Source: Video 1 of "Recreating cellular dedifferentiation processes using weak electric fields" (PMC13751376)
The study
The authors repeat a 1967 experiment in which nucleated amphibian red blood cells were exposed to very small direct currents in a non-uniform field. Blood from raucous toads (Sclerophrys capensis) and guttural toads (Sclerophrys gutturalis), collected with EDTA, lithium heparin or no anticoagulant, was diluted in amphibian Ringer's solution and sealed under a cover glass. Aluminium and silver foil contacts on the slide served as electrodes, fed by an adjustable current source (50 pA to 300 nA).

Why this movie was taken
It has no caption. It most likely shows one field of red blood cells watched continuously by light microscopy during stimulation. No stain or fluorescent marker is described; colour and contrast come from the unstained cells. It is a single panel. Species, anticoagulant, current, which electrode is near, frame interval, total duration and scale are not given, nor whether the current is on throughout. The smaller dark objects are not identified.

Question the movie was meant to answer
Does the appearance of the red blood cells change over the recording, and if so how, when and in which cells?

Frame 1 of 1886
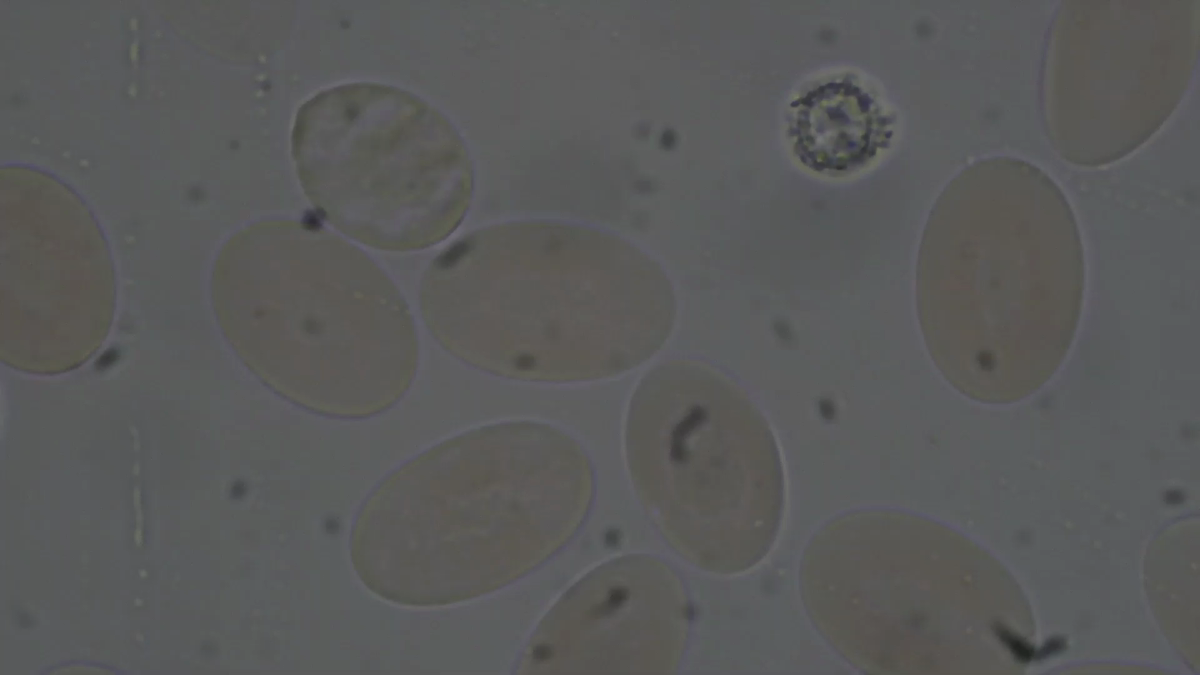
These toad red blood cells are smooth, flattened ovals packed with haemoglobin, and unlike mammalian red cells they keep a nucleus. In other nucleated red cells, a marginal band of microtubule bundles lies just under the membrane around the rim (PMC9687212) and, with a spectrin-actin skeleton under the membrane, probably holds the ellipse, while ion pumps and channels set cell volume. The mature nucleus is largely silent, its chromatin condensed. The 1967 work claimed that tiny direct currents could push such cells toward a less specialised state; this experiment asks whether current alters their shape, haemoglobin content or nucleus, against slower effects of confinement, pH or osmotic drift.

Most cells here look intact and at rest: their outlines are even, and their cytoplasm is uniformly tinted by haemoglobin against the clear Ringer's. Their nuclei barely show, with only faint central texture, probably because haemoglobin-rich cytoplasm and nucleus refract light similarly without stain. The population is not uniform, though. One rounder cell touching two neighbours already has a rippled surface and a weaker tint, about three quarters of its neighbours', suggesting that membrane folding and some haemoglobin loss or thinning began before the recording. A small, spiky, granular round cell could be a leukocyte or a badly crenated cell. The dark specks and rods, some overlying cells, should not be read as nuclei. Whether current is flowing yet is unknown.

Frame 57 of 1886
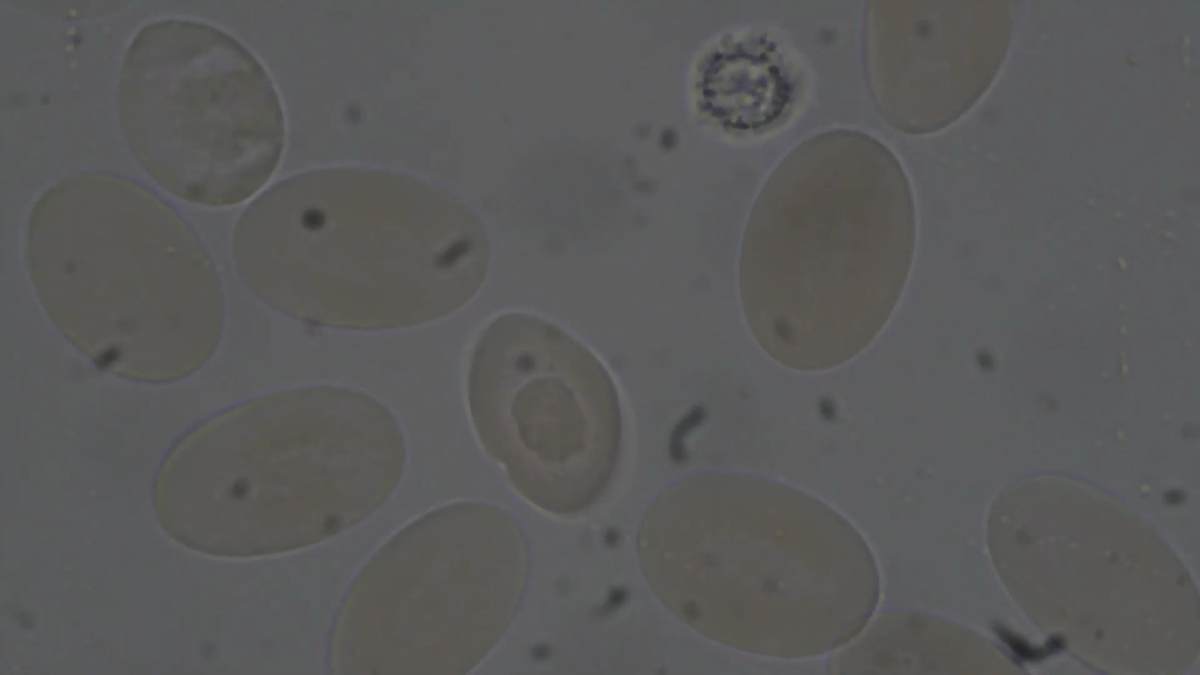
One red cell is departing from the resting state while most of its neighbours hold theirs. The small central oval, whose nucleus was barely hinted at before, shows a distinct nuclear outline early in the interval. By the end it has a well-defined nucleus inside a paler surround, a notched rim, and a gap from the cell it had touched. Its cytoplasm stays tinted, so it has not haemolysed. Probably its membrane permeability or pH has shifted, changing water content and chromatin compaction until nucleus and cytoplasm no longer match optically; the notch suggests local strain in the marginal band or membrane skeleton. Focus varies, and in one soft moment every cell shows a faint central ring, but whenever focus is sharp only this nucleus is clearly outlined.

The rippled cell is still folded, with its folds rearranged, and the spiky cell shows no lasting change. One responder could reflect current or prior fragility. Many dark specks and rods stay fixed while the cells shift together, so they lie in the optics, not on cells.

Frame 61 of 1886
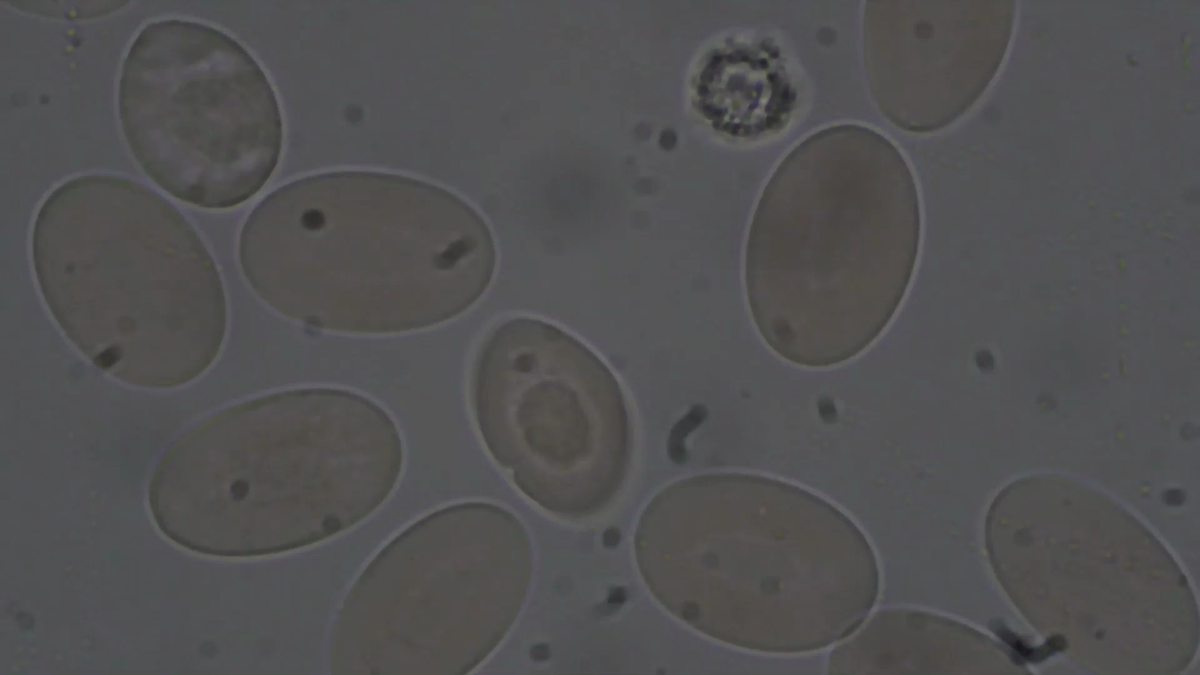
The red cells hold their state over these few frames. All the rims sharpen together, which marks a focus change rather than a change in membrane or haemoglobin. That shift works as a small test: the responding cell keeps its distinct nucleus, paler surround and notch at a new focal level, while its smooth neighbours still hide theirs. This supports a real difference inside that cell, probably in water content or chromatin packing, though its slightly softer nuclear edge should not be read as the chromatin loosening again. Its tint persists, so it has not visibly lost its haemoglobin.

The rippled cell also keeps its pale patches around a textured centre, possibly its nucleus, so its distortion is not just an effect of focus. The cells slip by small, unequal amounts without changing shape, which suggests loose attachment and weak flow under the cover glass; nothing here ties that movement to current.

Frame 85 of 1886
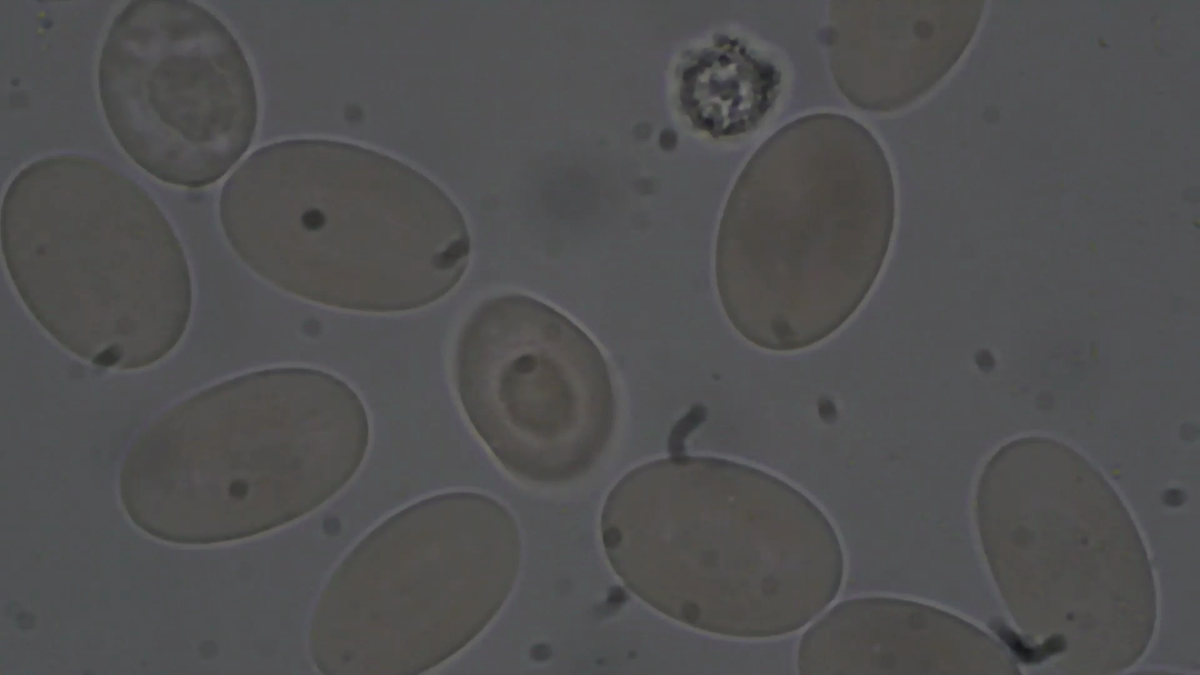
Two red cells now show a nucleus, while the smooth majority still do not. In the rippled cell, the textured centre has resolved into an oval body edged by the pale patches, which strengthens its reading as a nucleus. Some of that clarity may come from refocusing, so chromatin condensation cannot be claimed. In the first responder the nucleus and paler surround persist, but the rim notch can no longer be made out and the outline looks a little rounder. If that is not just softer focus, the marginal band and membrane skeleton have relaxed the local strain, perhaps with slight swelling. The two cells differ in pigment: the first responder stays as tinted as its neighbours, so it has not visibly lysed, whereas the cytoplasm of the rippled cell holds only about half their tint and has probably already leaked haemoglobin.

The whole group briefly slid away and returned, most likely because the slide was moved. Additional cells exposed then were smooth ovals with hidden nuclei, so the response is patchy rather than general. The cells came back slightly rearranged, fitting loose attachment rather than self-driven movement. The dark dot over the responder's nucleus is a fixed optical speck, not a nucleolus.

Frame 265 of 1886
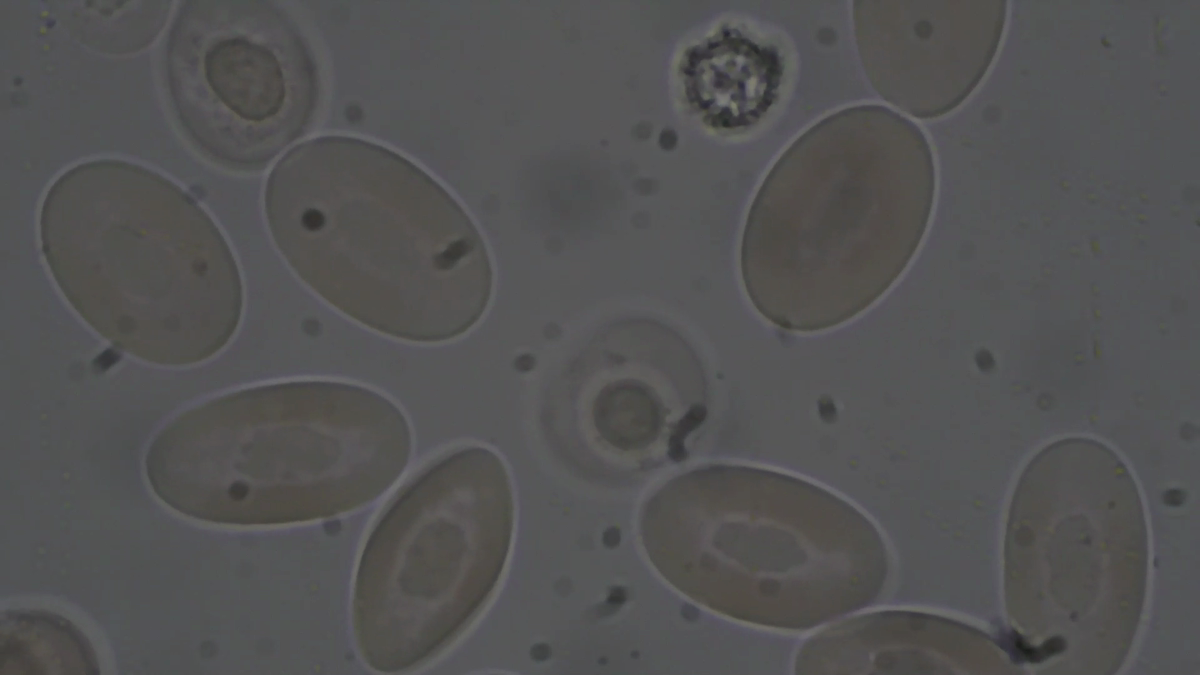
The first responder has probably haemolysed. It rounds up while its tint stays steady, then from about frame 215 its cytoplasm fades to less than half over roughly fifty frames, leaving a near-ghost around a compact, off-centre nucleus that goes from oval to round as the pigment leaves. That order fits colloid-osmotic lysis: a leaky membrane admits salt and water, the marginal band no longer holds the ellipse, and haemoglobin escapes. Its soft rim may partly be defocus, but neighbouring rims stay sharp. The rippled cell, already pale, has lost its folds and nearly all its remaining tint, exposing a darker nucleus that is still oval.

The response now spreads. Nuclei ringed by a pale zone emerge first in the oval below the responder, then in other lower cells, and last, faintly, in the upper-left ovals. These cells keep haemoglobin, and some become narrower rather than round, perhaps from water loss or skeletal strain. The upper-right oval still hides its nucleus. A spreading pH or ionic change, possibly electrode-driven, could explain this sequence, as could differing fragility.

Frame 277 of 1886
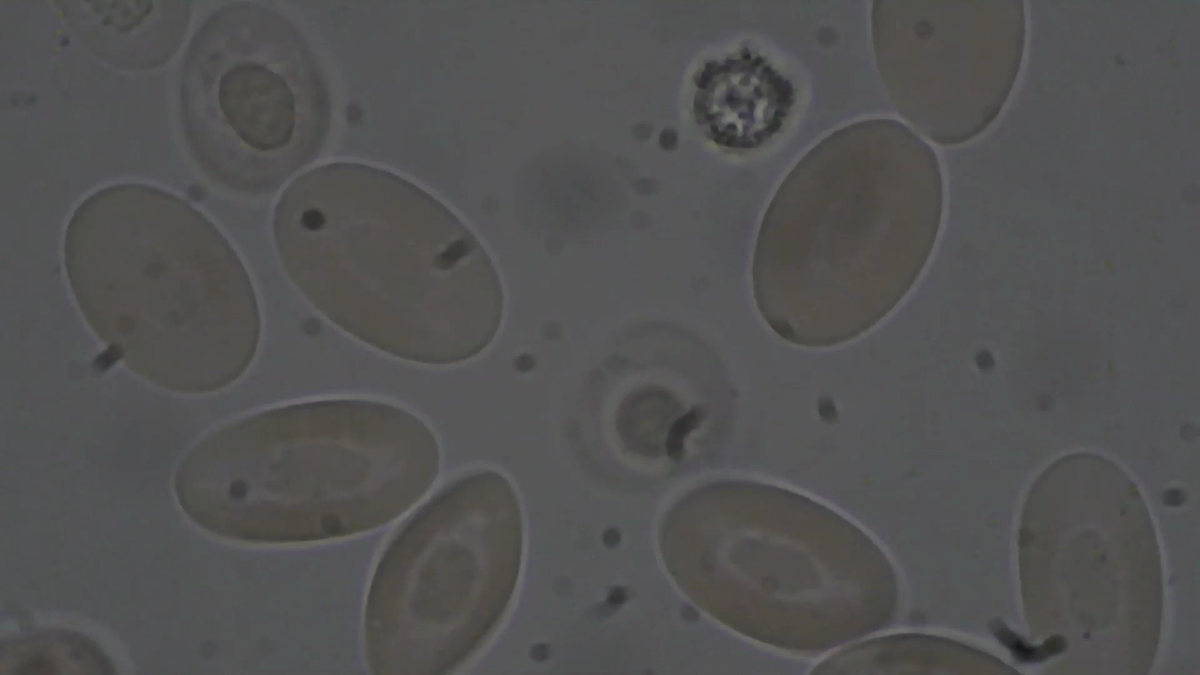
Lysis has not advanced visibly over this short interval, but the milder response extends beyond the original group. As the slide is moved away and back, neighbouring red cells come into view. One is rounded and slightly angular, with a compact nucleus in a pale surround, and the rounded cell at the field's edge also shows its nucleus. Both keep haemoglobin, so nuclear exposure and loss of the ellipse can precede, or occur without, lysis. A smooth oval beside them shows only a faint nucleus. Unlike the smooth cells exposed around frame 85, this mixture suggests a wider but uneven change, probably in ions, pH or water balance; whether these are the same cells is uncertain.

The first responder remains a pale ghost around its nucleus after the move, supporting haemoglobin loss rather than momentary defocus. Its envelope and nucleus evidently outlast its cytoplasmic contents. The upper-right oval still hides its nucleus, so susceptibility differs even within this group. Without the electrode position, nothing here separates a current effect from cell fragility.

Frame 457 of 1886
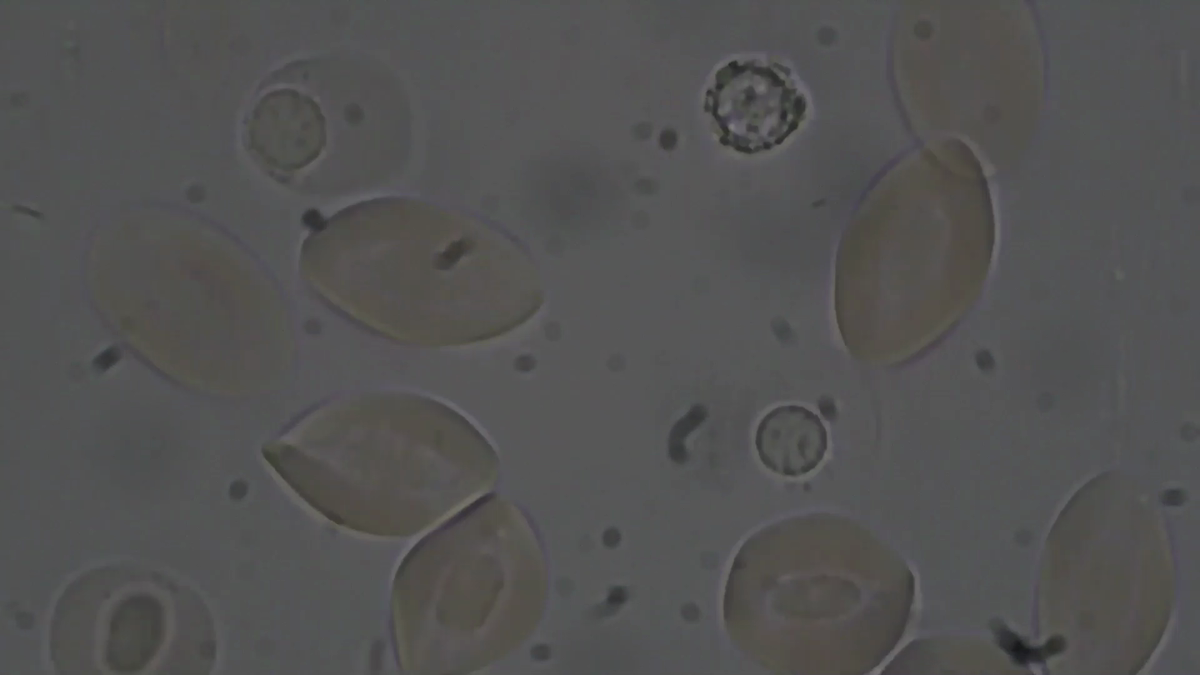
The red cells are losing their structural support more widely, and three cells have now lost most of their haemoglobin. Retained haemoglobin does not mean stability: the lower ovals develop pointed ends and creases, then the middle upper-left oval does too. The cell below the first responder shortens and turns angular. Probably the marginal band is buckling or detaching as volume and membrane tension change. The upper-right oval, the last holdout, tapers late and shows a pale central zone.

The formerly rippled cell is now a round ghost whose nucleus has changed from oval to round and shifted against the rim. Its nucleus covers about the same area as before, so this is rounding rather than clear swelling, probably because the skeleton that stretched and centred it has failed. The first responder's nucleus shows clumped chromatin inside a thin envelope, which fades from view only when focus softens at the end. The cell at the lower-left edge drains from full tint to a faint remnant while its nucleus is still oval, so haemoglobin can leave before the nucleus rounds. This looks more like progressive injury than orderly dedifferentiation, though its cause remains unresolved.

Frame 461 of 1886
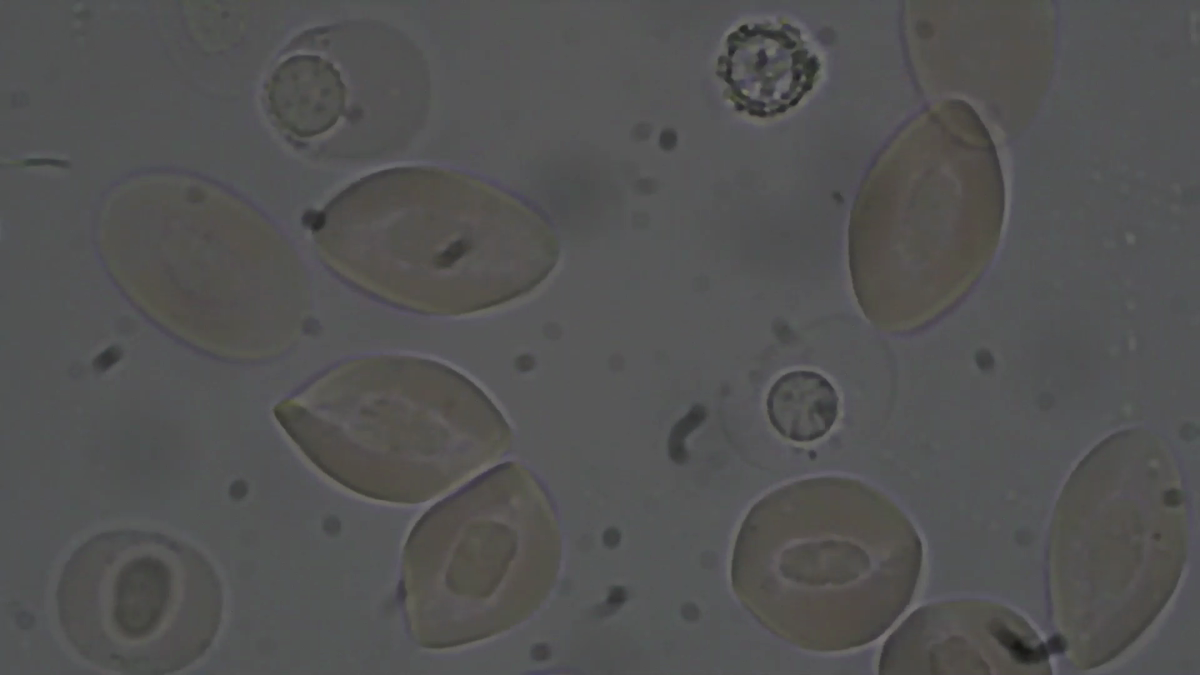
The red cells probably do not change state over these few frames. The cells move together and come into better focus, so the view is clearer without the injury having advanced. The first responder's thin round envelope is clear again around its nucleus. A membrane that has leaked its haemoglobin but kept its outline fits a resealed or still-porous ghost. The nucleus keeps its size and uneven, clumped chromatin.

The upper-right oval now shows an oval nucleus with a pale border, so even this last holdout has entered the milder state while keeping its haemoglobin. The crease in the pointed oval runs from its tip toward the nucleus, probably a membrane fold. The lower-left cell, now fully in view, is round and pale with only a faint remnant of tint around an oval nucleus in a clear zone, so its haemoglobin loss is nearly complete.

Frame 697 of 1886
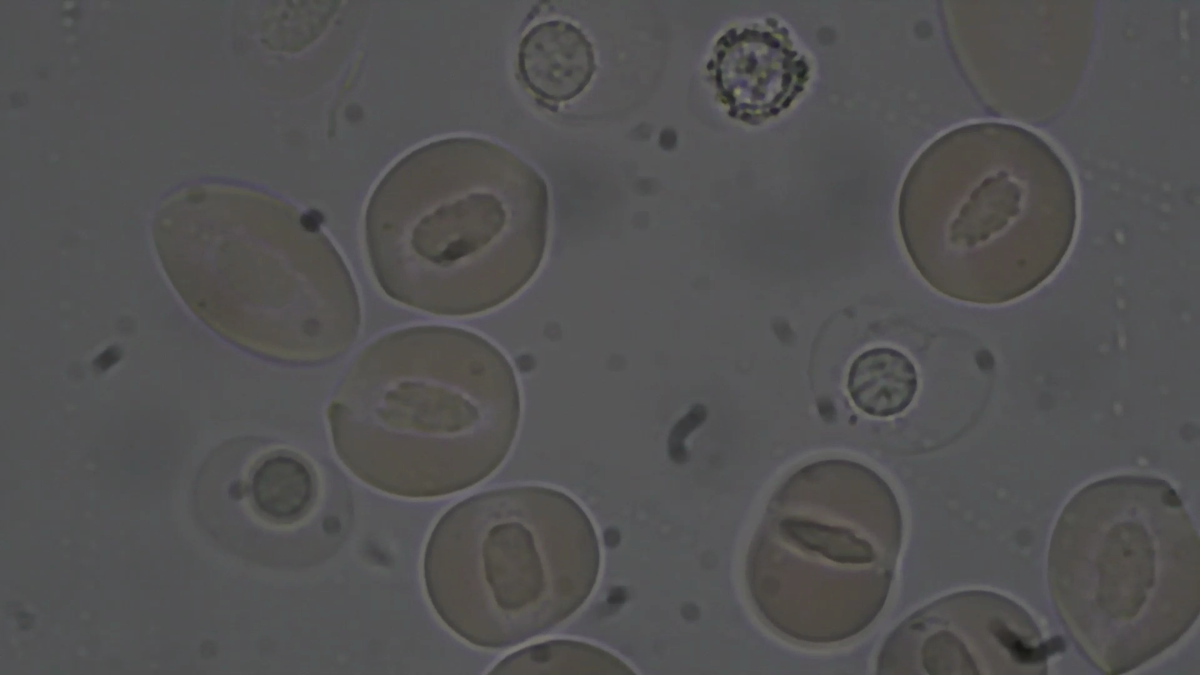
The red cells are moving from pointed ellipses to rounded cells, so the points now look like an intermediate stage. The upper-right cell becomes almost circular, and its two left-hand counterparts and the lower oval blunt their tips as they shorten and widen. Probably the marginal band can no longer resist membrane tension. Their tint persists or deepens, consistent with cells thickening as they round, with or without swelling. Their nuclei stay elongated but gain sharp, often scalloped borders, suggesting chromatin compaction or envelope wrinkling.

The lower-left cell, already mostly drained, rounds its nucleus and loses the last of its tint to become a ghost. This repeats the nuclear rounding seen in the formerly rippled cell, and here most haemoglobin left first.

The cell below the first responder rounds, lengthens across its narrowing nucleus, then gains a waist where the nuclear tips meet the rim. No chromosome separation is visible, so a fold or uneven cytoskeletal constraint is likelier than division. The pale upper-left oval keeps its ellipse, so susceptibility still differs.

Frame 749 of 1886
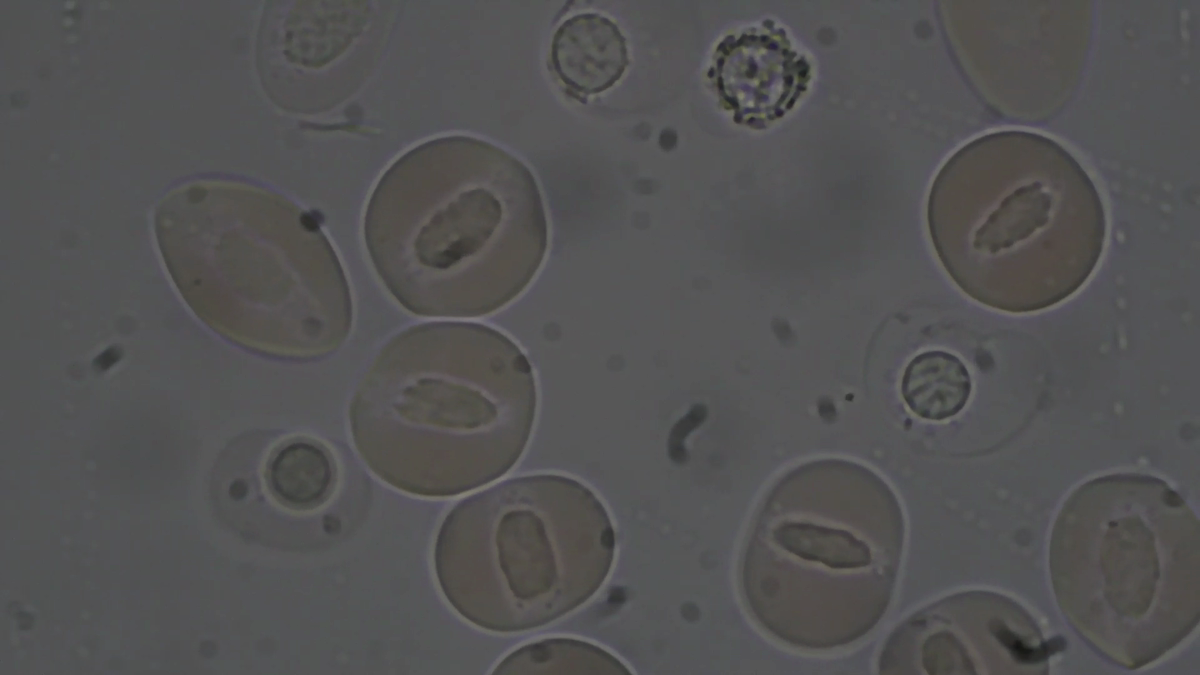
The rounding red cells are releasing their local folds, and in one of them haemoglobin begins to escape at the same moment. Just after frame 697 the cell below the first responder springs out of its waist within about four frames: the pinched rim smooths, the cell broadens, its wrinkled nucleus thickens slightly, and its tint drops by about a quarter while its rounded neighbours stay level. A sudden membrane failure that lets cytoplasm out and slackens the rim fits best; in electroporated human red cells, haemolysis also starts abruptly, with a sudden movement (PMC10097772). The nucleus stays single and elongated, which weakens any reading of division. The left-hand cell with a notched edge also smooths out but keeps its haemoglobin, so a fold can relax without a leak.

The upper-right nucleus looks slightly slimmer but stays scalloped, fitting continued compaction, although a small tilt could do the same. The first responder's ghost drifts farther than nearby intact cells, yet its nucleus keeps its size and coarse chromatin bands, so the remnant is stable.

A pale cell coming into view at the top edge has little tint but an oval, granular nucleus. If it has lysed, nuclear rounding is not required for haemoglobin loss. The pale upper-left ellipse still resists rounding.

